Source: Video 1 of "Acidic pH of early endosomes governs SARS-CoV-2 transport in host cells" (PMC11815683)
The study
The authors ask whether the pH inside early endosomes affects how SARS-CoV-2 spike protein is carried through host cells. They alter pH by overexpressing NHE9, a sodium-proton exchanger that lets protons leak out of endosomes, in HEK293T cells expressing the human ACE2 receptor (HEK293T-hACE2).

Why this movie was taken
It is the control for a comparison with NHE9-overexpressing cells (Video 2). The file order and caption point to the control; no label in the frames confirms it. Purified spike protein (receptor-binding domain) tagged with Alexa Fluor 647 was bound to live cells on ice for 30 min, warmed to 37 °C for 5 min, washed and imaged by HILO (thin inclined-sheet) microscopy. Single panel, greyscale: bright signal is tagged spike protein. The nucleus is not labelled in this channel. Recorded at 10 frames per second, 83 nm per pixel originally; shown at 10 times recording speed. No clock is printed; the real time covered is not stated. The length of the white scale bar is not stated for the movie (2 µm in the related figure).

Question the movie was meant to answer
How do endosomes carrying spike protein move in a control cell?

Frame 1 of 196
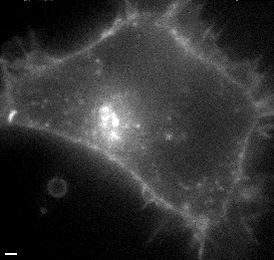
Spike's receptor-binding domain, held by ACE2, is being carried from the surface of this presumed control cell into its endosomes, and the label is now split between the two. Tagged protein still outlines the plasma membrane and its thin protrusions, as expected if much of the receptor-bound pool has not been internalised. Inside, faint puncta scattered through the cytoplasm are probably endosomes. A much brighter cluster lies deep in the cell beside a broad dim area that may be the nucleus, which is unlabelled here. Its compactness suggests endosomes gathered near the microtubule-organising centre, though one frame cannot show how they got there. A bright, elongated body at one narrow end of the cell could be packed endosomes or spike aggregated at the surface.

In other cells, dynein hauls endosomes inward along microtubules and kinesins pull them outward, while the V-ATPase pumps protons into the lumen. NHE9 lets protons leak out, so overexpressing it should make early endosomes less acidic. The authors ask whether that alters spike transport; this cell supplies the baseline. The test in coming frames is whether puncta make directed runs, jiggle in place, or join or leave the central cluster.

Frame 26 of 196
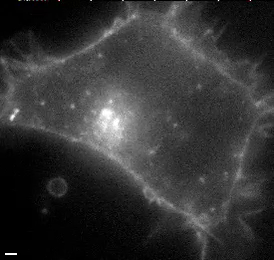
Spike-carrying compartments, probably endosomes, split into a confined majority and a few that make directed runs. One beside the dim, possibly nuclear area barely shifts at first, then travels obliquely toward the concave cell edge for about two scale bars. A second appears just beneath the membrane across the cell from that edge and moves almost straight inward for nearly two scale bars. A third, in the periphery beyond the nuclear area, runs about two scale bars roughly along the concave edge within ten frames, then disappears. Such persistent directions fit motor-driven transport along microtubules, which are not visible here. All three end nearer the central cluster but none reaches it; in HeLa and RPE cells dynein drives most long inward endosome movements (PMC3167862), so it is a likely motor. Brightening, dimming and stretching along the way may reflect passage through the thin light sheet rather than cargo change.

By contrast, a punctum beneath the membrane nearer the narrow end only wanders locally, as if tethered or pulled by opposing motors. The central cluster stays put while its bright lobes rearrange, so its members are probably mobile. The bright body at the narrow end bends and now shows two lobes, so it is probably not one rigid aggregate.

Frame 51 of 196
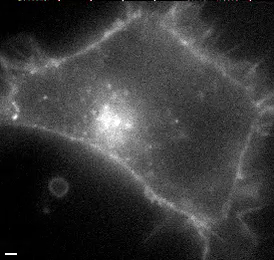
Over this interval most of the endosomes that stay visible are held in place, with no new long run. The endosome that had come in from beneath the far membrane advances less than one more scale bar, then stalls over the edge of the possible nucleus and looks dimmer, as motor detachment, tethering or opposing pull could each make it do. The endosome in the narrow part of the cell wanders within about half a scale bar, and two others, one beside the cluster and one at the possible nuclear area, barely move.

Several peripheral endosomes fade from view, as does the endosome that had run toward the concave edge, which blurs first. None can be traced into the cluster, so they more likely left the thin light sheet than delivered cargo. The cluster keeps its position while its lobes regroup, consistent with short-range movement or fusion among its members.

A ring-like bulge on the concave membrane flattens. Before it does, a spike-rich spot lingers on its inner face, separates and moves about one scale bar inward before fading. This may be an endocytic carrier pinching off, or an endosome passing beneath the membrane.

The bright body at the narrow end draws out into a hooked arc, brightest at one end. This strengthens the case for a flexible structure, perhaps a tubulating endosome, a chain of endosomes or folded surface membrane.

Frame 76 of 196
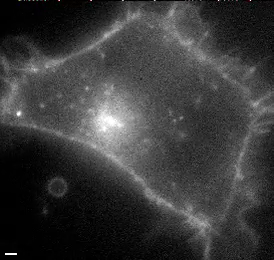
Local rearrangement dominates until late in the interval, when one endosome starts to move fast. A faint spike-carrying endosome appears over the possible nucleus, brightens and covers about one scale bar in five frames, heading straight for an endosome that is almost stationary. It comes in as a separate particle, so the several puncta now seen there are not fission products of the single one. Its speed and straight path fit motor pull along a microtubule.

At the cluster's nuclear side, a punctum stands apart, shifts back toward the cluster and is no longer separate by the current frame. Docking, fusion or a slight focus change would look alike here.

The bright body at the narrow end collapses from a hooked arc into one compact spot, then briefly lengthens in different directions before rounding up again. A tubulating endosome retracting its tubule, or a short chain of endosomes bunching, fits better than a fixed aggregate; folded membrane is not excluded.

A hooked, spike-labelled projection appears on the inner side of the plasma membrane, with a punctum at its inner end. It could be an endocytic tubule or a membrane fold, but no carrier is seen travelling away. The narrow-part endosome drifts about one scale bar.

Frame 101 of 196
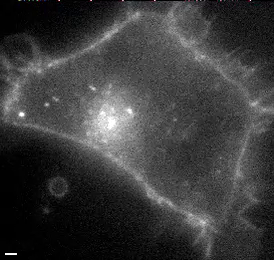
Two spike-carrying endosomes now make directed runs over the possible nucleus, while most others shift only locally. The fast one meets the almost stationary endosome, passes it and runs on toward the concave edge, covering nearly three scale bars in seven frames before fading. The stationary endosome is left in place, so this was a crossing rather than a lasting fusion. Two frames later a spot reappears ahead and continues outward along the earlier runner's route; it may be the same endosome. Meanwhile the endosome that had stalled after coming in from the far membrane resumes and drifts, blurred, about two scale bars deeper. This go-stop-go behaviour fits motors engaging and releasing a microtubule.

At the cluster's nuclear side, a distinct endosome emerges and brightens, stretches into a short rod, then becomes a compact, lobed spot. Tubulation under motor pull, or two endosomes docking, could do this.

The hooked membrane projection disappears, and a faint punctum then appears progressively deeper, roughly one scale bar inward, before being lost. It may be an endocytic carrier leaving the surface, but it is too dim to be certain.

In the narrow part, one endosome and the bright body shift slightly toward the cluster along with the cell's end, so local retraction may carry them, though another nearby drifts the opposite way. The bright body lengthens, then rounds again.

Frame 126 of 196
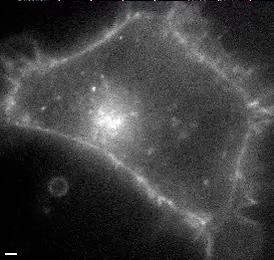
Spike-carrying endosomes again mostly hold position, with short, individual shifts. The one just outside the cluster, facing the narrow end, stays almost fixed while its paired spots become a single compact one; two docked endosomes fusing, or a short tubule retracting, could do this, as could simple rotation. Farther into the narrow part, two endosomes drift apart, one edging outward and the other slightly toward the cluster, so here they move independently rather than being carried together by local retraction.

The bright body shifts slightly, then dims to a diffuse patch beside the concave membrane. Its blurring favours movement out of the light sheet, though dispersal is possible. The nuclear-side endosome edges toward the cluster and fades; a faint spot later reappears there, so fusion is not established.

On the far side of the cell, an endosome appears, brightens and drifts less than a scale bar inward from the side membrane. Another appears near the membrane opposite the concave edge, but its route cannot be traced.

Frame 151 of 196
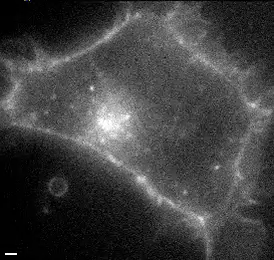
Spike-carrying endosomes mostly stay where they are in this interval, and the apparent jump on the far side of the cell is probably one carrier replacing another in the light sheet. The endosome there holds its position and then fades within a couple of frames, just as a second becomes visible about one and a half scale bars away, closer to the side membrane. Both are faintly visible together in one frame, so two endosomes at different depths explain this better than a single one running between the two places. The second then brightens and stays almost still, as if tethered or held by balanced pull.

The endosome just outside the cluster keeps its place but stretches into a double-lobed form and becomes compact again. This weakens the earlier fusion reading and favours a transient tubule, a docked pair or rotation.

At the cluster's nuclear side, a spot moves less than a scale bar inward, forms a streak and ends as a bright lobe of the cluster. This is better evidence of joining than before, though docking and fusion cannot be separated. The narrow-part endosome brightens and fades nearly in place, probably by moving through the light sheet.

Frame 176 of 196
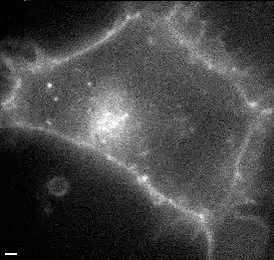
Spike-carrying endosomes come into view in the narrow part of the cell, showing how many carriers one thin light sheet misses. A faint, diffuse patch gives way to a bright, compact endosome, and a dimmer one sharpens beside it. Movement up or down into the sheet explains this better than new uptake, since neither is traced in from the membrane. The brighter one then shifts less than a scale bar away from its almost stationary neighbour, so the two are probably not rigidly linked. A third endosome briefly elongates and edges toward the concave membrane, again moving independently.

The endosome just outside the cluster stays almost fixed but dims, still consistent with tethering. Within the cluster, the nuclear-side lobe ends as part of a straight rod, suggesting a tubule drawn out by motors or endosomes aligned on one track. The far-side endosome beside the side membrane stays nearly stationary, then fades without a visible departure, so it more likely left the light sheet than ran away, though its fate is unknown.

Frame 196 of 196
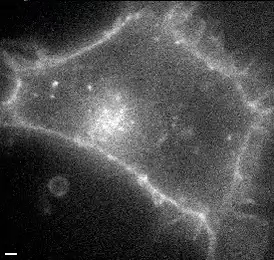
A faint spike-carrying endosome makes a directed run, and it retraces a route used before. It starts about two scale bars inside the concave membrane and advances steadily inward toward the possible nucleus, covering nearly two scale bars and stretching along its path. Its course overlies that of the first endosome seen to run, to within about a third of a scale bar, but in the opposite direction. A shared microtubule, or a bundle, used by motors of both directions would explain this, though the track is not labelled. The path passes beside the central cluster and ends farther from it, so this is not delivery there.

In the narrow part, the bright endosome shifts about one scale bar and spreads into a diffuse patch while its dim neighbour also blurs, before both sharpen. The endosome beside the cluster stays sharp, so local movement through focus is likelier than swelling. That endosome brightens almost in place, supporting tethering. The cluster's rod breaks into spots, re-forms at a steeper angle and fades, favouring a transient tubule or alignment over a stable structure.

Overall, this presumed control cell shows mostly confined endosomes with occasional directed runs; its lumenal pH remains unmeasured here, and comparison requires the NHE9 cell.

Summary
In this presumed control cell, spike's receptor-binding domain is probably carried from ACE2 at the plasma membrane into endosomes, which motors and tethers then move or hold. Surface label outlines the cell throughout, while internal label sits in scattered puncta and a cluster beside the possible nucleus, perhaps at the microtubule-organising centre. Three endosomes make runs of about two scale bars between frames 1 and 26. One of them then stalls and resumes between about 76 and 92. The fastest appears at 71, crosses a stationary endosome and covers nearly four scale bars by 83. A last run, from 176 to 196, retraces the first runner's route in reverse. Otherwise endosomes wander locally, stretch or pass through the light sheet; an apparent jump near 131 is probably two endosomes exchanging visibility. The bright body at the narrow end bends, hooks and rounds up, then blurs by 126. The cluster keeps its place as its lobes rearrange, but fades relative to the cytoplasm while the membrane does not, so defocus or dispersal is likelier than uniform bleaching alone. No clock is shown. If every recorded frame was kept, the movie spans about 20 seconds.

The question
The movie answers partly. Spike-carrying endosomes in this cell are mostly confined, with occasional directed runs, some interrupted by pauses. The clearest runs fall within frames 1–26, 71–92 and 176–196. Early endosomes in HeLa and RPE cells likewise move mostly short distances with occasional long, fast excursions (PMC3167862). Confinement is clearest beside the cluster, where a punctum stays almost fixed from 101 to 196. Most runs bring endosomes nearer the cluster, but none ends there; the best joining event, in 126–151, begins close beside it, so long-range delivery is not shown. Several endosomes enter or leave the light sheet, so many tracks are incomplete. Absolute speeds, endosome identity, microtubules and pH are not shown. One presumed control cell cannot establish an effect of NHE9.

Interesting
1. Neighbouring endosomes behave very differently: one beside the cluster stays nearly fixed through frames 101–196 while changing shape and brightness, whereas another crosses a stationary endosome at 78 and runs on, and the routes of two runners overlap in opposite directions (1–28 and 176–196). Tethers or opposing motors may hold some while others use shared microtubules. I am confident of the movements, but not their cause. Tracking with labelled microtubules, actin and ER, then inhibiting dynein or depolymerising microtubules, would help separate these.

2. The bright body at the narrow end repeatedly lengthens and rounds up between frames 1 and 101. It may be a tubulating endosome sorting ACE2–spike, or surface membrane. I am confident that it is flexible and unsure that it is internal. Rab5 and SNX1 markers, with an acid wash or a quencher of surface label, would test this.

3. A spike-labelled ring outside the cell persists with little movement through all the frames shown. It could be a shed bleb or large vesicle carrying ACE2, and so a decoy that binds spike away from cells. Its persistence is clear, but its identity is a guess. A membrane dye, ACE2 staining and cells lacking ACE2 would test it.

